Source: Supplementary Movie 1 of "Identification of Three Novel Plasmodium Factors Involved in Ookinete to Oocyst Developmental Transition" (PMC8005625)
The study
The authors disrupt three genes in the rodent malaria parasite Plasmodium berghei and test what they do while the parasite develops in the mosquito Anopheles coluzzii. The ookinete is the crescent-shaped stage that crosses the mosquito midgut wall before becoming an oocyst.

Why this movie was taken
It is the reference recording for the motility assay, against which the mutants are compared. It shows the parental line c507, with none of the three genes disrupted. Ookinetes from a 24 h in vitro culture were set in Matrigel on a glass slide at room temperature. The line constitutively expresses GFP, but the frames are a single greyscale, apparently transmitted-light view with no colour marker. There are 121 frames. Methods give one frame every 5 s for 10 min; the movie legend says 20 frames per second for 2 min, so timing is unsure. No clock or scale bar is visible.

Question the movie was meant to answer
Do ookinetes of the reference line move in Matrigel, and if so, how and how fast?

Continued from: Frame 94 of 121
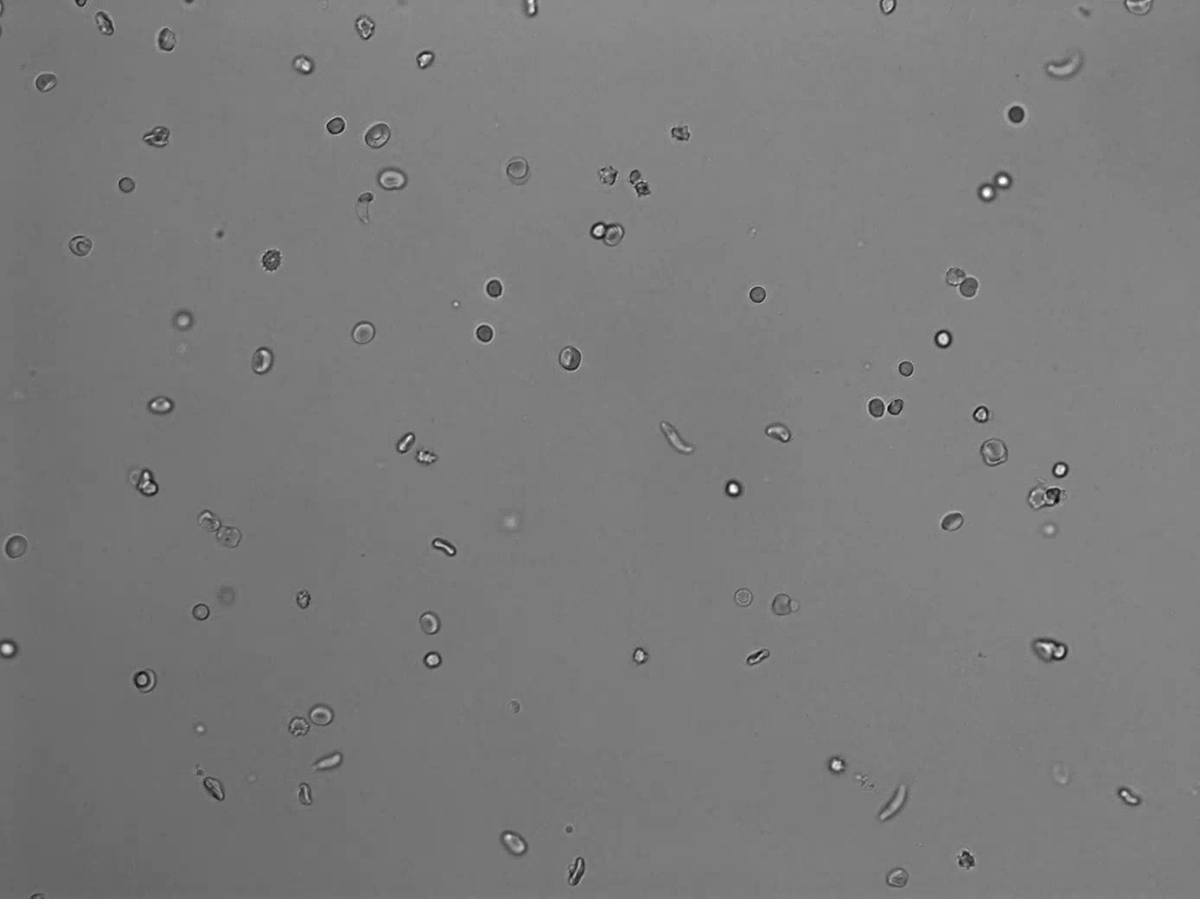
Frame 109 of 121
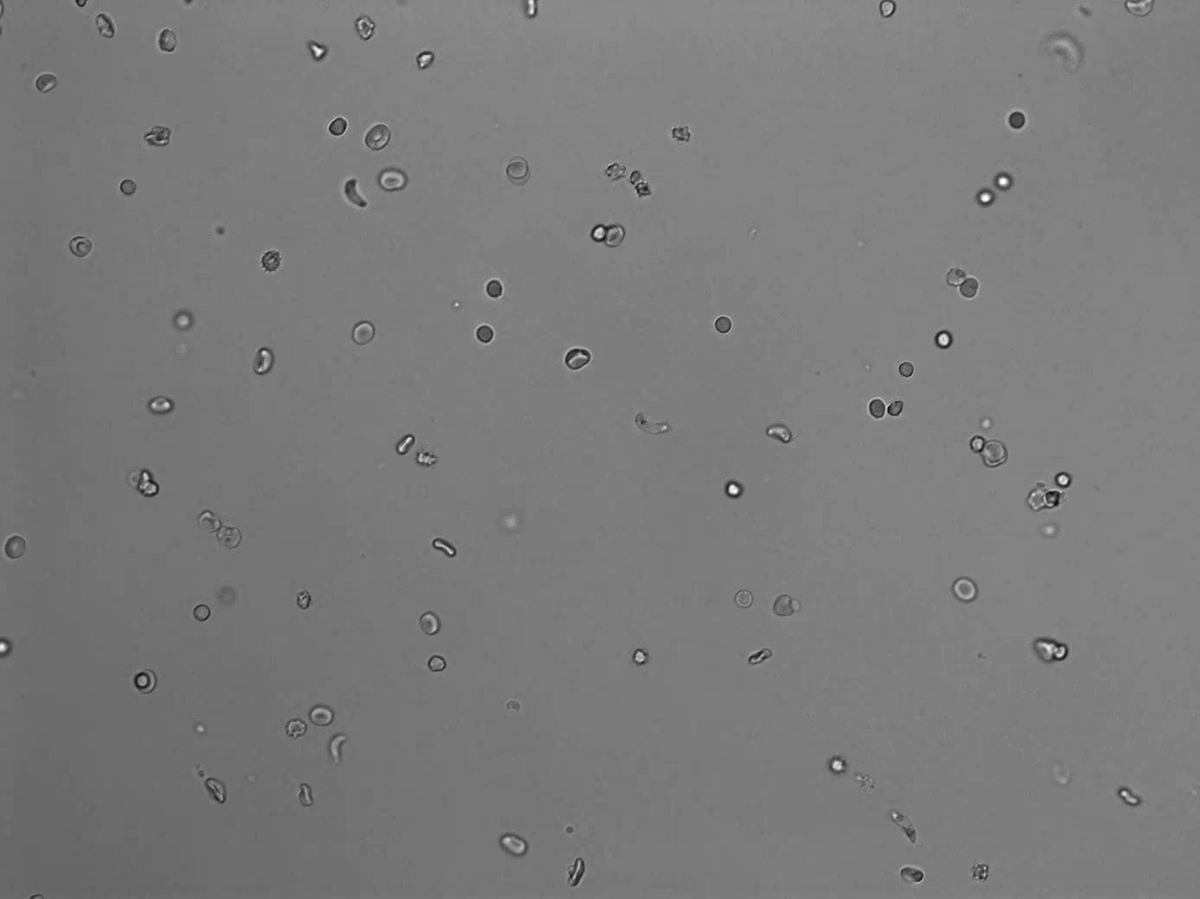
The central ookinete now glides across the field: after barely moving at first, it slides over half a length along its axis, then its leading end curves upward. That is roughly 5 µm per minute at 5 s per frame. The cell was therefore never stuck. Its corkscrew path has probably just turned into the focal plane, where travel can be seen; a new adhesive grip is another possibility that the movie cannot test.

The lower-right ookinete also advances about half a length, foreshortening before reopening on an axis tilted the opposite way. At upper left, the tapered ookinete shrinks to a dark, near end-on profile and unfolds as a crescent, with a modest advance. The lower-left one swings steeply upright, and the upper-right one flips its curve while blurring out of focus. All five remain active, with much of their motion hidden in depth.

One erythrocyte first tips face-on, then abruptly travels more than an ookinete length, while a smaller cell stops beside another erythrocyte. Both fit passive, local transport.

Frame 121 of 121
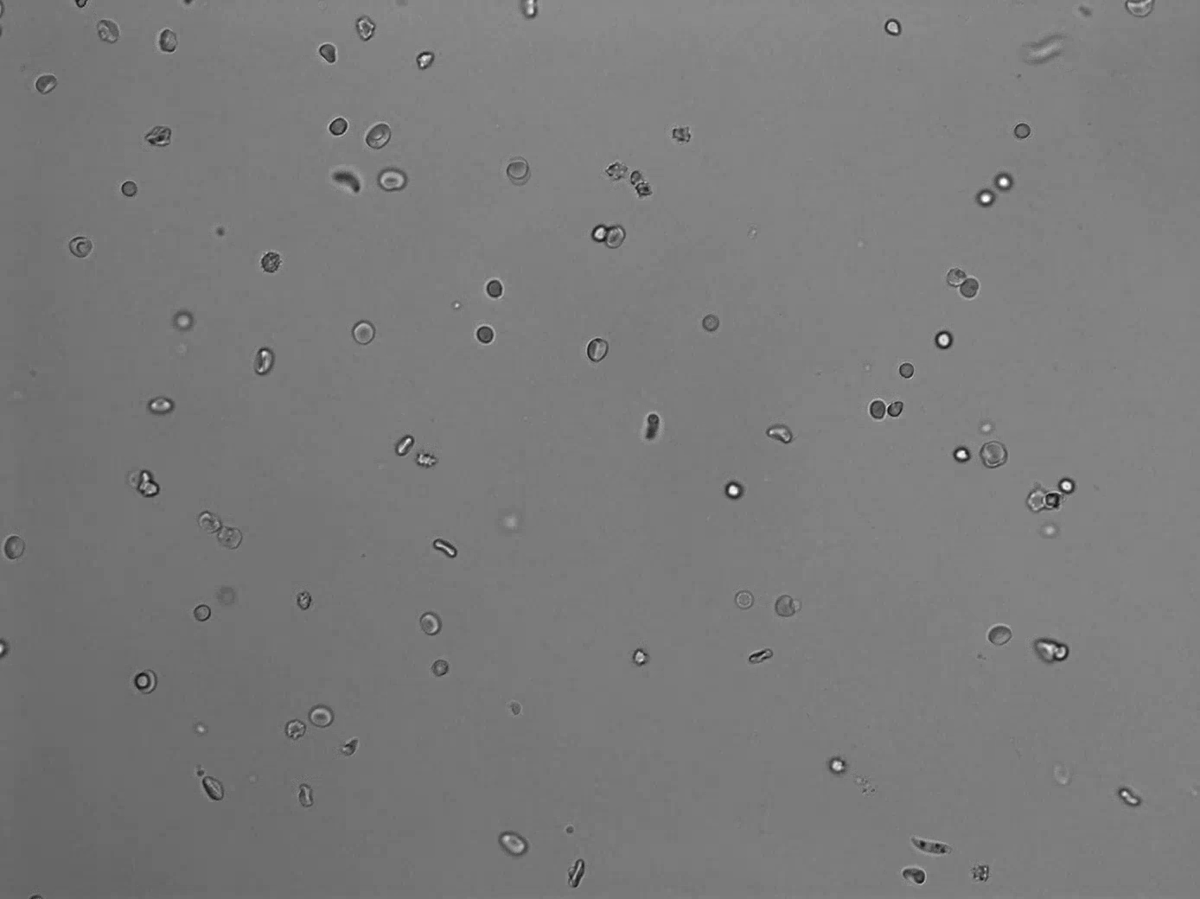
The ookinetes remain motile to the end, and the central cell's run along the focal plane gives way to another turn through depth. Its trailing part draws in behind a nearly stationary, darkening end until the cell is end-on, then its body reopens almost at right angles, as expected of a rigid crescent following its own curve.

The lower-right ookinete swings from steep to nearly horizontal and advances about two-thirds of a body length, about 7–8 µm per minute if frames are 5 s apart. The upper-left cell goes nearly end-on and reopens as an arch, the lower-left one arches and then foreshortens, and the upper-right one flattens while out of focus, all with modest travel. Over the recording the two upper ookinetes have each gone about two body lengths against the direction shared by the moving erythrocytes, so passive flow cannot explain their paths.

An erythrocyte still tumbles over more than an ookinete length, fast then slow. The reference line therefore glides by repeated corkscrew turns, best judged by rotation coupled to axial advance. The motor mechanism remains inferred from other work.

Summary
Ookinetes are polarised, crescent-shaped cells. In other work, an actin–myosin motor beneath their membrane pulls surface adhesins rearward, driving gliding. Five probable parental-line ookinetes are motile in Matrigel throughout the 121 frames (0–10 min if frames are 5 s apart). Each repeatedly flips its curve, turns end-on or leaves focus, as expected of a nearly rigid crescent turning through the gel's depth.

The upper-right cell couples turning to travel from the start, flipping its curve and back about every 22 frames until it tips out of focus near frame 76 (6 min 15 s). The lower-right cell barely travels until frame 22 (1 min 45 s), then becomes the steadiest traveller, ending about three body lengths from its start. The lower-left cell glides in every interval, first one way, then curving back. The upper-left cell turns in cycles of roughly 11–21 frames, advancing quickly until frame 37 (3 min) and slowly afterwards. The central cell first moves about a body length, loops, glides over half a length by frame 109 (9 min), then turns end-on and ends near its origin. Most blood cells stay put; about a quarter shift noticeably, probably passively.

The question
The movie answers this largely: yes for whether they move, well for how, less well for how fast. Frames 1, 22, 67, 94 and 121 show travel with changing axes and curvature; frames 37 and 52 best show curve reversal coupled to advance. Corkscrew gliding is the best reading, but a flat view cannot give handedness; three-dimensional tracking elsewhere found left-handed helices (PMC4286792).

The turning rate supports 5 s frames: the two upper cells then take about 1.2 and 1.8 min per turn, against 1.6 ± 0.4 min for wild-type ookinetes in Matrigel (PMC4286792). If 121 frames spanned 2 min, turning would be several times too fast. Straight steps between the ten noted frames give about 3–4.5 µm per minute, with bursts of 7–8, for cells about 11 µm long. Hidden depth makes these minimum estimates; the three-dimensional study found 10.5 ± 2.3 µm per minute. Net displacement alone ranges from almost nothing to about 3 µm per minute, so it would misjudge the central cell.

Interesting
First, ookinetes keep turning whether or not they travel across the field (upper-left cell, frames 37–94; central cell, frames 52–121). Gliding through the gel's depth could explain this for the central cell, whereas weak adhesive grip or stiff gel could let a cell spin in place. I am confident of the unequal travel, but not its cause. Three-dimensional GFP tracking, traction imaging with embedded beads and varied gel density could separate these.

Second, nearly all blood cells that move go the same general way, though each starts and stops separately. Slow, patchy flow in unevenly set gel is the likeliest cause. In the two mutant recordings I compared, blood cells mostly hold still, so this seems particular to this preparation. Both upper ookinetes travel against it; the lower-right one largely travels with it, so its distance may be partly assisted. Near gliding ookinetes, two erythrocytes also shift the opposite way (frames 28–37 and 67–81), which fits local pushing. Beads, ookinete-free gels and motor-inhibited ookinetes would define the assay's background.

Third, dark grains appear inside the lower-right ookinete (frames 1, 22 and 121) and the upper-right one (frame 67). They are probably haemozoin; optical effects are possible, so I am moderately sure. Polarised light could test this, and an apical marker could show whether grain position reports polarity and gliding direction.

